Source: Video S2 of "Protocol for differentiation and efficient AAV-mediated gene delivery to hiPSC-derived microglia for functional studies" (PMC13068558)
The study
The authors differentiate microglia from human induced pluripotent stem cells, deliver genes to them with an adeno-associated virus (AAV-cMG capsid), and describe how to record calcium activity in the living cells.

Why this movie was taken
It demonstrates calcium imaging within single microglia in monoculture. Transduced cells express the calcium sensor GCaMP8s (green, brighter when calcium rises). The paper notes that cells lacking the sensor can show granular, usually perinuclear autofluorescence under the 470 nm light, which does not report calcium. Cells on a glass coverslip are perfused with artificial cerebrospinal fluid at about 34 °C and imaged by widefield fluorescence; the protocol suggests 5 or 10 frames per second. ATP is added to the circulating fluid (final 100 µM by the protocol); the label "+ ATP" is shown in part of the movie. Single panel, playback 30× speed, no printed clock. Scale bar 10 µm.

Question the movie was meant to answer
Does the GCaMP8s signal change before or during ATP application, and if so, when and in which parts of the cell?

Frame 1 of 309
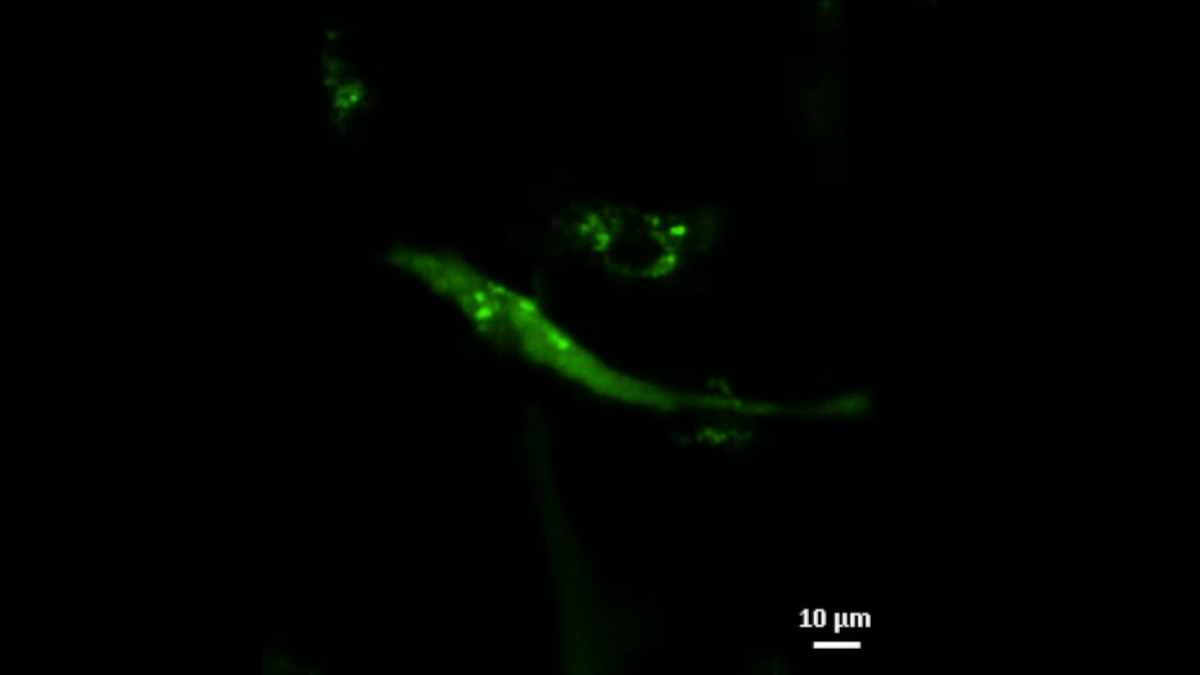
Microglia, the brain's immune cells, monitor their surroundings for signals such as ATP, which leaks from damaged cells. In microglia generally, ATP opens P2X channels that admit calcium, while ATP and its breakdown products act on P2Y receptors, some of which trigger IP3-driven calcium release from the endoplasmic reticulum. Pumps then clear the calcium. The experiment will test whether bath ATP drives such a rise here, and whether calcium fluctuates without it.

One elongated microglia, roughly 100 µm from end to end, clearly expresses GCaMP8s: the sensor fills its cytosol smoothly from the thick body into a thin process with a slightly widened tip, so body and process can be compared. The "+ ATP" label is absent, so this is baseline. The moderate, fairly even signal fits a resting cell, but sensor amount and cell thickness also set brightness, so one frame cannot give its calcium level.

The bright granules in its body are probably autofluorescent, perhaps lysosomal material. Similar granules ring a dark, nucleus-sized gap in the neighbour above, which lacks obvious diffuse sensor; they should not be read as calcium. The faint, smooth cell below may express little sensor, have low calcium, or lie out of focus; a later response could help tell.

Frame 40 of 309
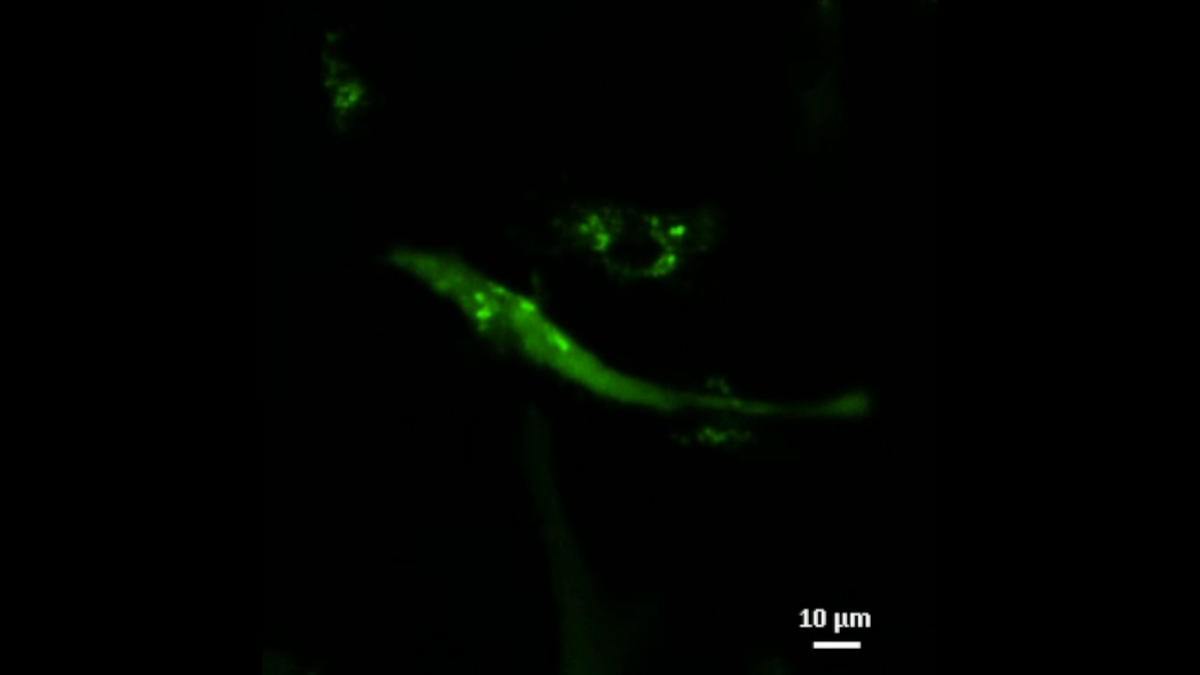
The microglia's process tip is already active before ATP: its GCaMP8s signal jumps by more than half within two or three frames near frame 20, then stays high and uneven to the end of the interval. The tip keeps its outline and position and the granules beside the process do not brighten, so this is probably a local calcium rise rather than spreading or refocusing. In mouse brain slices, spontaneous calcium transients are about five times more frequent in single microglial processes than in somata (PMC10791787), so a quiet body with an active process end is not unusual. The thin stretch behind the tip brightens slightly, and the rise goes no further toward the body.

The thick body stays at a steady baseline and no "+ ATP" label has appeared. Entry and leak from stores are therefore probably balanced there by pumps, and this quiet stretch gives a reference for the body, though not for the tip. The granules in the neighbour lose about 5% of their light, as slow photobleaching of autofluorescence would. The faint cell below stays dim, so its sensor content remains unresolved.

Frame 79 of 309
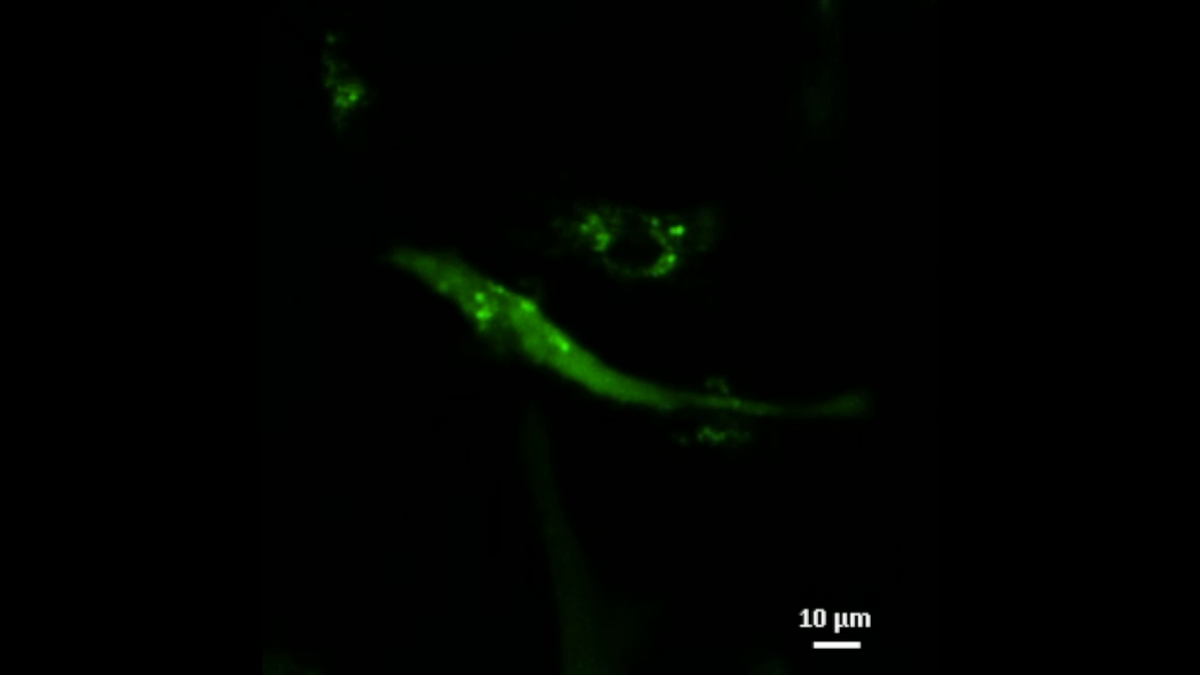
The microglia's process tip is returning to rest after its spontaneous rise. GCaMP8s signal there stays high and uneven at first, then decays gradually from about frame 60 to roughly half its frame 40 level, while the thick body stays as bright as before. The tip keeps its width and position, so pumps clearing a small volume explain the fade better than thinning or loss of focus, although a slight lift of the tip is not excluded. The tip level seen at frame 1 may not have been fully at rest either, since the signal now falls below it.

A thin protrusion on the upper side of the body, straight at the start of the interval, folds over into a small hook, probably through actin-based remodelling of the cell edge. The body is therefore calcium-quiet before ATP, but its edge is moving and its process tip is not silent. The granules continue to dim slowly and evenly, which fits bleaching of their own light, while the body's cytosolic sensor shows no matching loss.

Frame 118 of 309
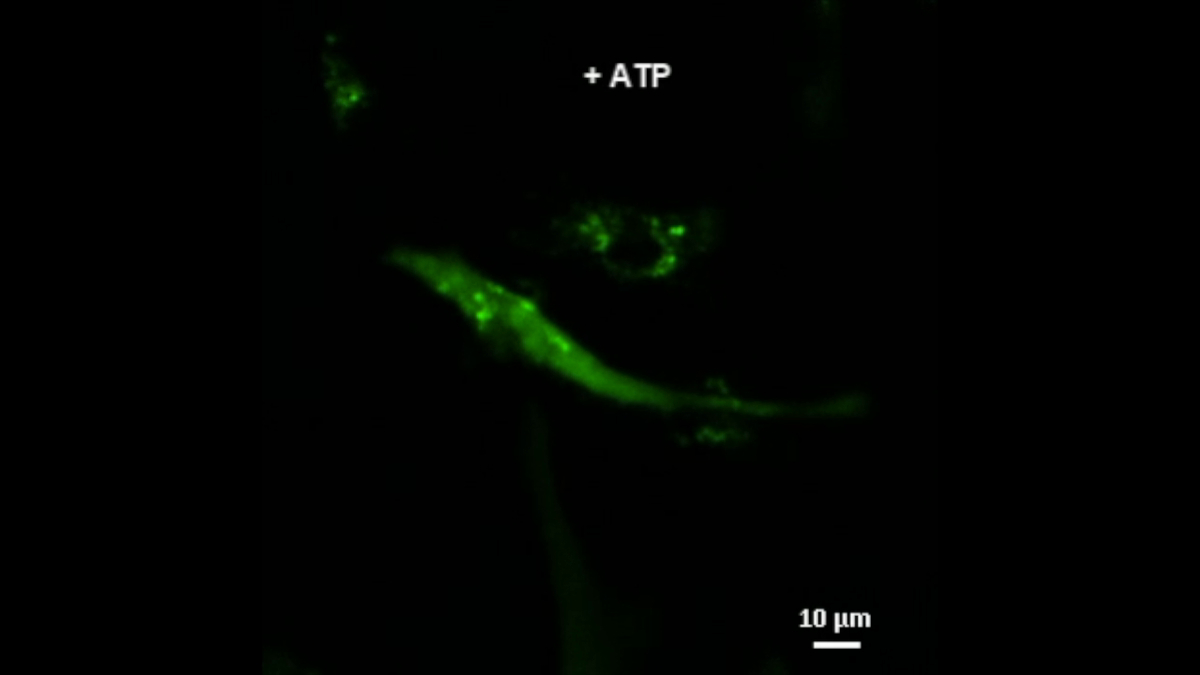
The microglia shows local calcium activity before the "+ ATP" label, which first appears at frame 115. The process tip gives a second, briefer transient near frames 81–86, rising by about two-thirds in a few frames and fading by frame 90. A short segment of the process flickers around frames 100–102. Then, at frames 111–113, the granule-rich half of the body steps up by about a quarter to a third and stays there, just before the label. The smooth half, beside it, does not change.

The two process events are probably spontaneous. The step in the body is harder to assign: it could be spontaneous too, or the label could have been placed a few frames after ATP began to reach the cell. In microglia generally, P2X channels open within milliseconds and P2Y-driven store release follows within seconds, so a low first dose could produce a small, local rise. No cell-wide response has begun by frame 118, and because the ATP is mixed into circulating fluid, it may not yet have reached an effective concentration. The hooked protrusion persists with little change.

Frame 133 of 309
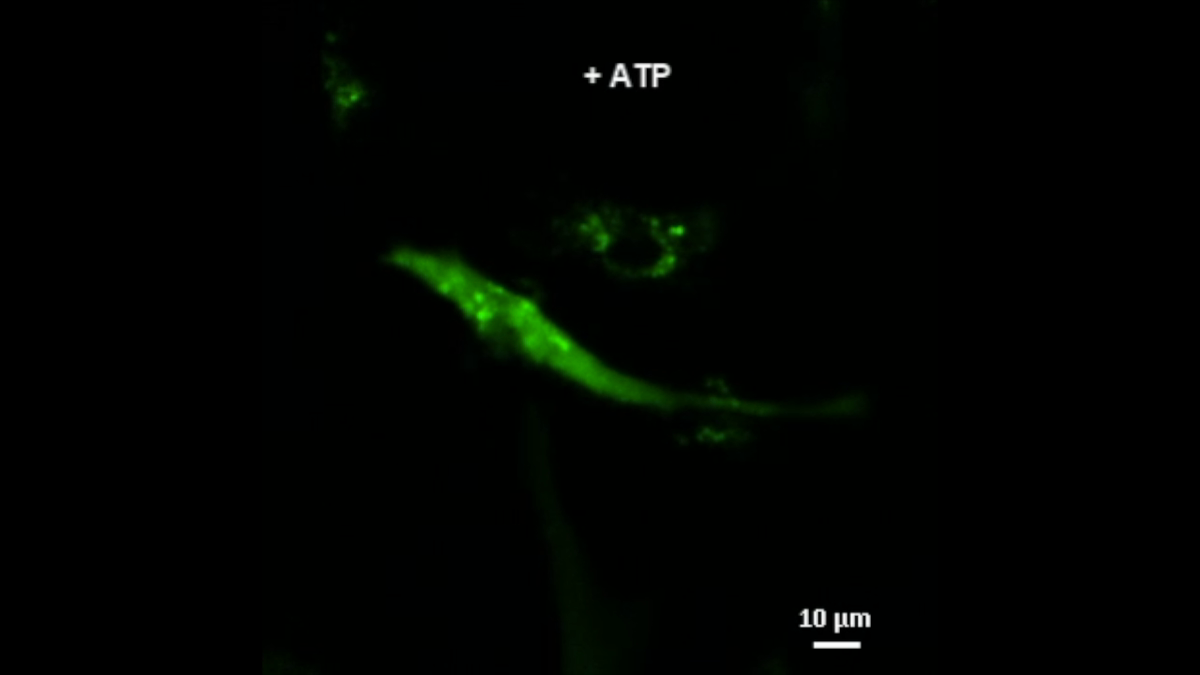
The microglia now begins its main response, and it starts at the short tapered end. The granule-rich half, already slightly raised, climbs further to a small peak near frame 124, falls partly back by frame 128, then rises steeply from about frame 131. By frame 133 its GCaMP8s signal is roughly twice the pre-ATP level and still climbing. The thick middle has only started to brighten, and the root of the process, the process itself and the far tip have not. The delay fits ATP building up in the circulating fluid until enough receptors are engaged.

The early start at one end may mean that this region has more receptors, more readily released stores, or simply meets ATP first. P2Y-driven store release and P2X entry both remain possible.

The neighbour's granules do not brighten with this cytosol, which argues against a lamp change and strengthens the autofluorescence reading. The faint cell below does not brighten either; if anything it dims slightly.

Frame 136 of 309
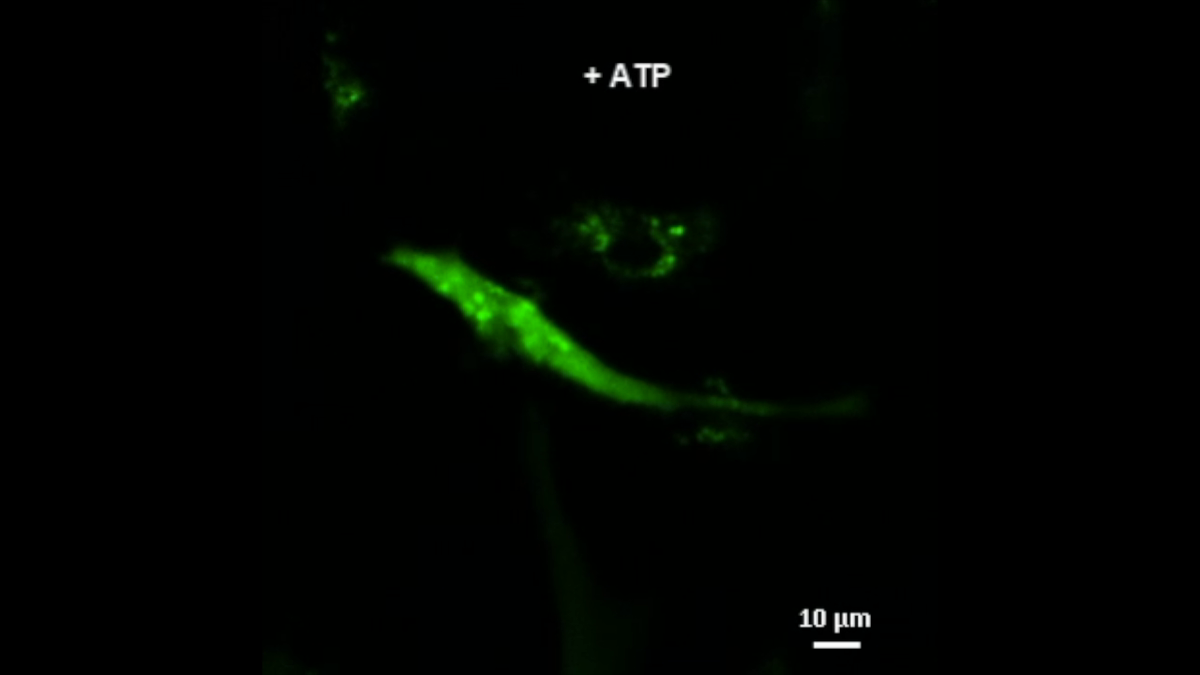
The microglia's calcium is spreading along the body from the tapered end, not rising everywhere at once. By frame 136 the GCaMP8s signal in the granule-rich half has reached about two and a half times its pre-ATP level and is still climbing. The region just past it is less far along, the thick middle lags behind that, and the narrowing root of the process has only just begun to lift. This graded order is what an advancing calcium front would give, probably through store release relayed from site to site, since calcium and IP3 sensitise neighbouring IP3 receptors. ATP reaching different parts of the membrane in sequence, or a graded receptor density, could look similar.

The thin process and far tip still show no rise, as expected if the front has not reached them, although their weak signal could hide a small increase.

Granules in the body stand out less as the surrounding cytosol brightens. The neighbour's granules and the faint cell below do not brighten, so the rise belongs to this sensor-filled cell.

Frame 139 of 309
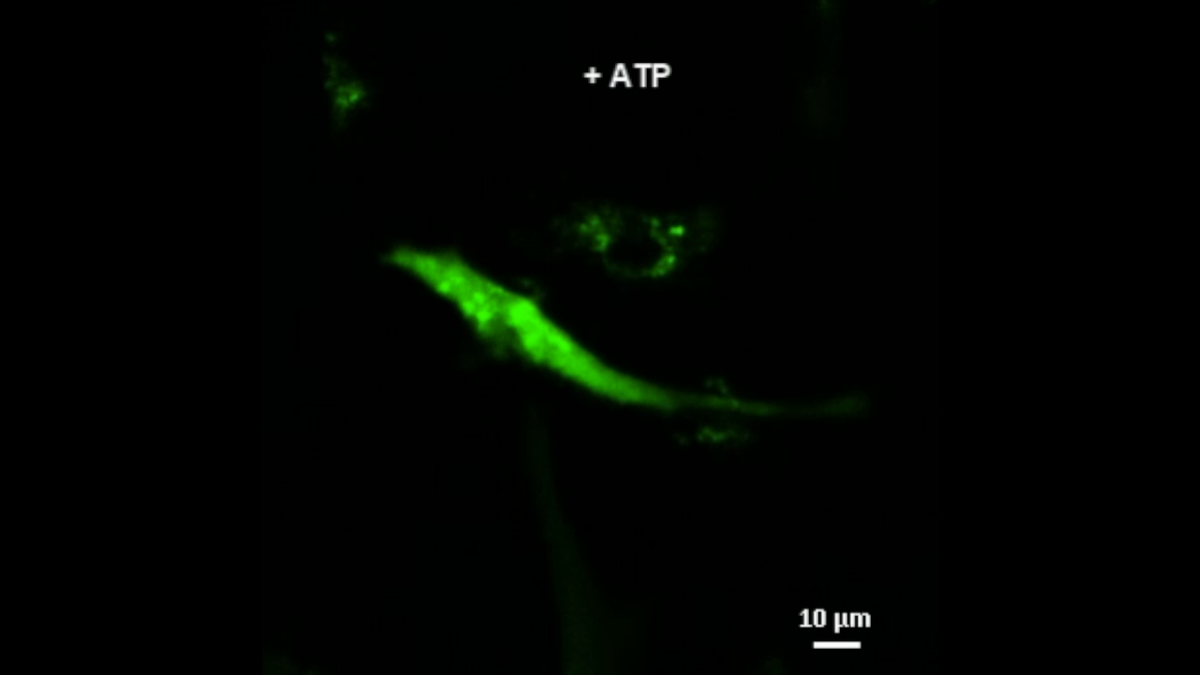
The microglia's calcium front is moving from the granule-rich half into the smooth half that leads to the process. The granule-rich half reaches its peak at about frames 138–139, at nearly three times its pre-ATP signal, while GCaMP8s signal in the region next to it and in the thick middle keeps climbing and the root of the process makes a smaller gain. The brightest absolute gain has therefore shifted to the smooth half because that half is later in the same rise, not because it alone is responding. Each region's supply still outpaces its clearance until its own peak. Store release feeding on itself, since calcium sensitises IP3 receptors, would carry such a front; P2X entry as ATP accumulates may add to it.

The smooth half is also brighter before ATP, so the same relative rise makes a larger absolute change there. The process and far tip remain dim, so the front has not visibly entered them. The neighbour's granules and the faint cell below do not brighten.

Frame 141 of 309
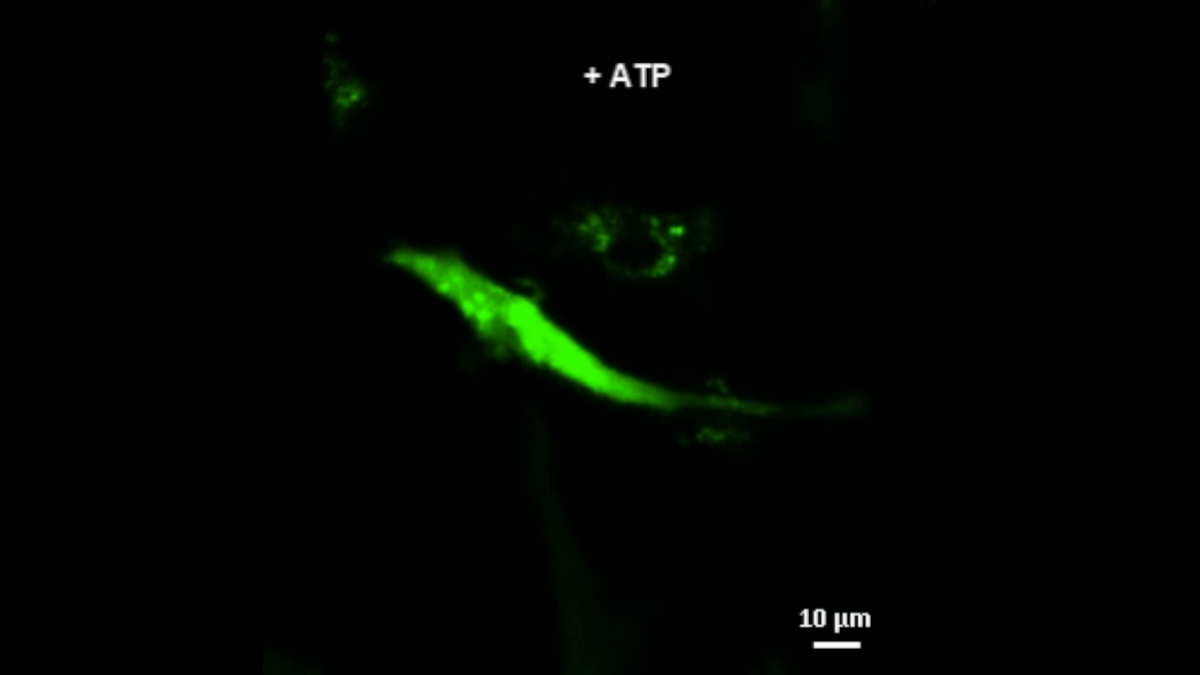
The microglia's calcium front now sweeps through the smooth half of the body. GCaMP8s signal in the thick middle rises steeply in both frames to more than twice its pre-ATP level, the root of the process follows just behind it, and the middle looks uniformly bright, so display saturation may hide part of its rise. The granule-rich half, which peaked just before, eases by only a few percent and remains about 2.7 times its pre-ATP level.

The two halves are therefore not moving in opposite directions in any strong sense: one is at the top of its response while the other catches up. Much of the sharp border in brightness was already present in weaker form before ATP, and probably reflects more sensor or a thicker cytosol in the smooth half, exaggerated by the rise. Because the front passes across this border without stopping, a single continuous cytosol is the simpler reading, although two closely coupled cells are not excluded.

The process shows only the first hint of a rise where it leaves the body. The neighbour's granules do not brighten.

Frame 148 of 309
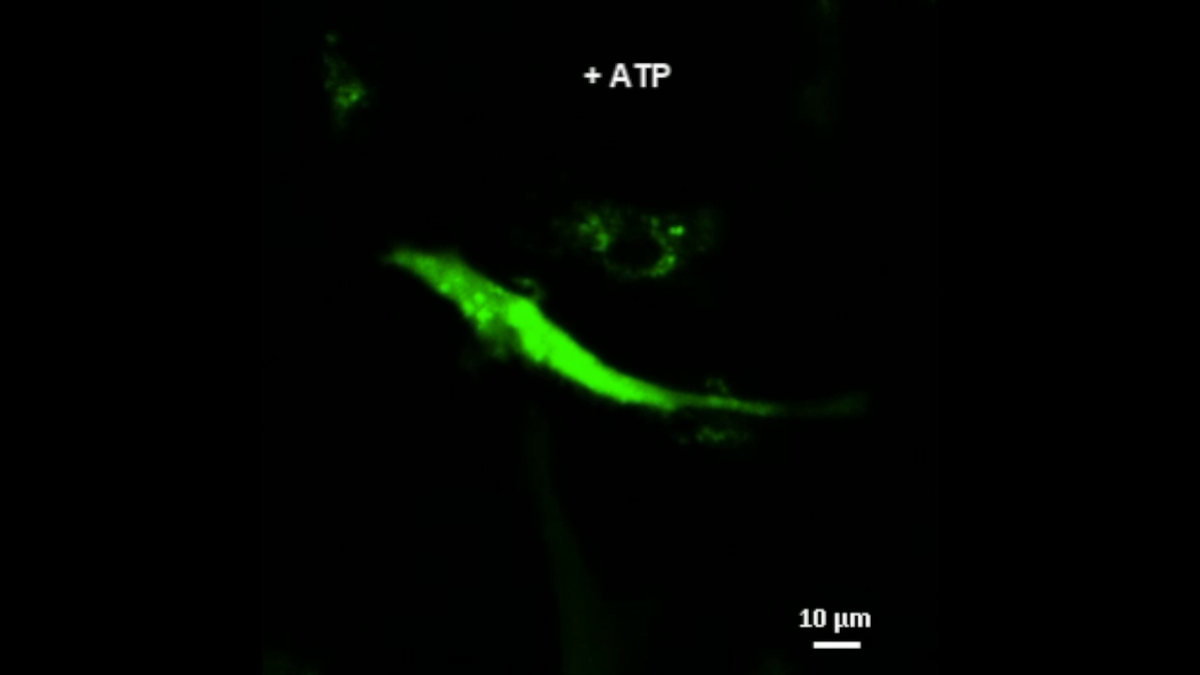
The microglia's calcium front crosses the root of the process and enters the process itself. GCaMP8s signal at the root peaks at about three times its pre-ATP level near frames 144–145 and then begins to ease. The near process doubles by frame 148, and the segment beyond it is climbing as the interval ends. The order, body then root then process, fits a relayed wave of store release travelling along the cell; diffusion of calcium alone would be expected to weaken with distance more than this. Saturation still hides the time course in the thick middle.

The thin stretch and the far tip have not risen, and the tip even dims slightly, so the front has not reached the far end. The folded protrusion on the upper side of the body has also brightened, so calcium reaches this small extension too.

The granule-rich half eases slowly but remains about two and a half times its pre-ATP level, so it is still strongly elevated. The neighbour's granules do not brighten, and the faint cell below is dimming slowly.

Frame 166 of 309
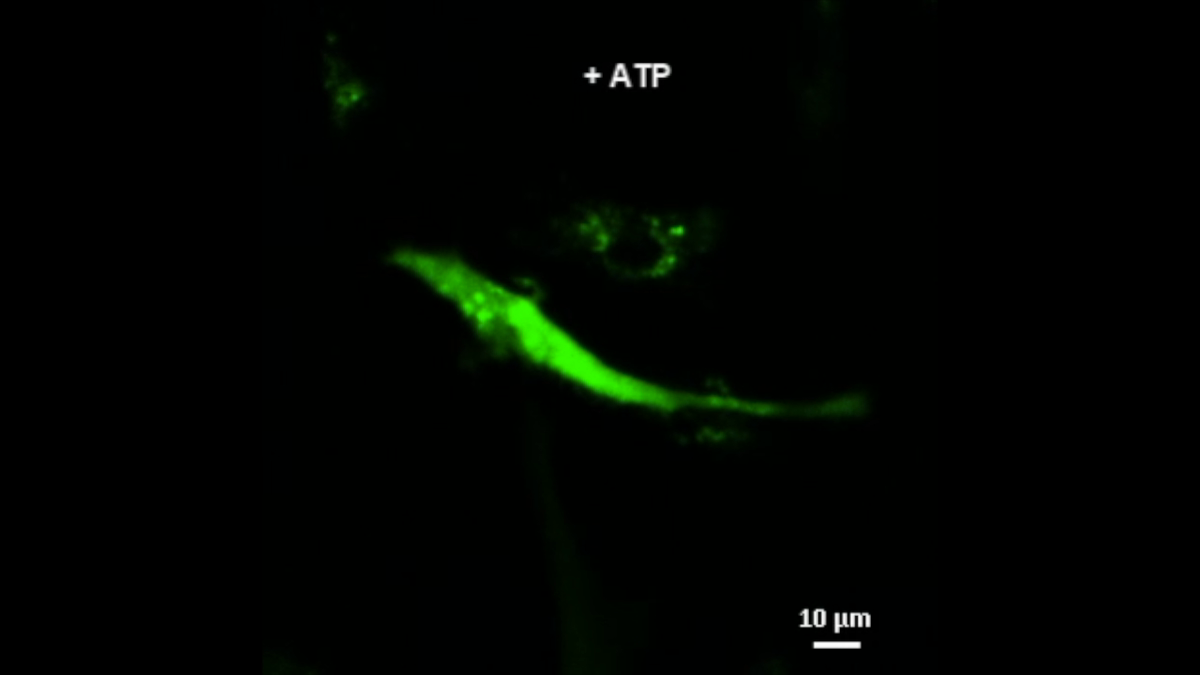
The microglia's calcium front reaches the far end of its process. GCaMP8s signal peaks in the middle of the process near frame 150, roughly doubles in the thin stretch by about frames 154–157, and then rises in the widened tip, which reaches half of its gain near frame 157 and its peak near frame 166. Because each stretch follows the one before it, a relayed wave from the body explains the late tip better than an independent local response, although the tip's own receptors and stores probably help to sustain the relay. The whole front takes about 25 frames to travel the 109 µm from the tapered end to the tip, and it is slower in the thin process than in the smooth half of the body. The tip's outline hardly changes. Its peak is below that of its spontaneous rise before ATP.

Behind the front the decline has begun. The granule-rich half and the root of the process each lose about 15% of their signal, so clearance now exceeds supply there. The saturated middle hides how far it has fallen. The faint cell below continues to dim.

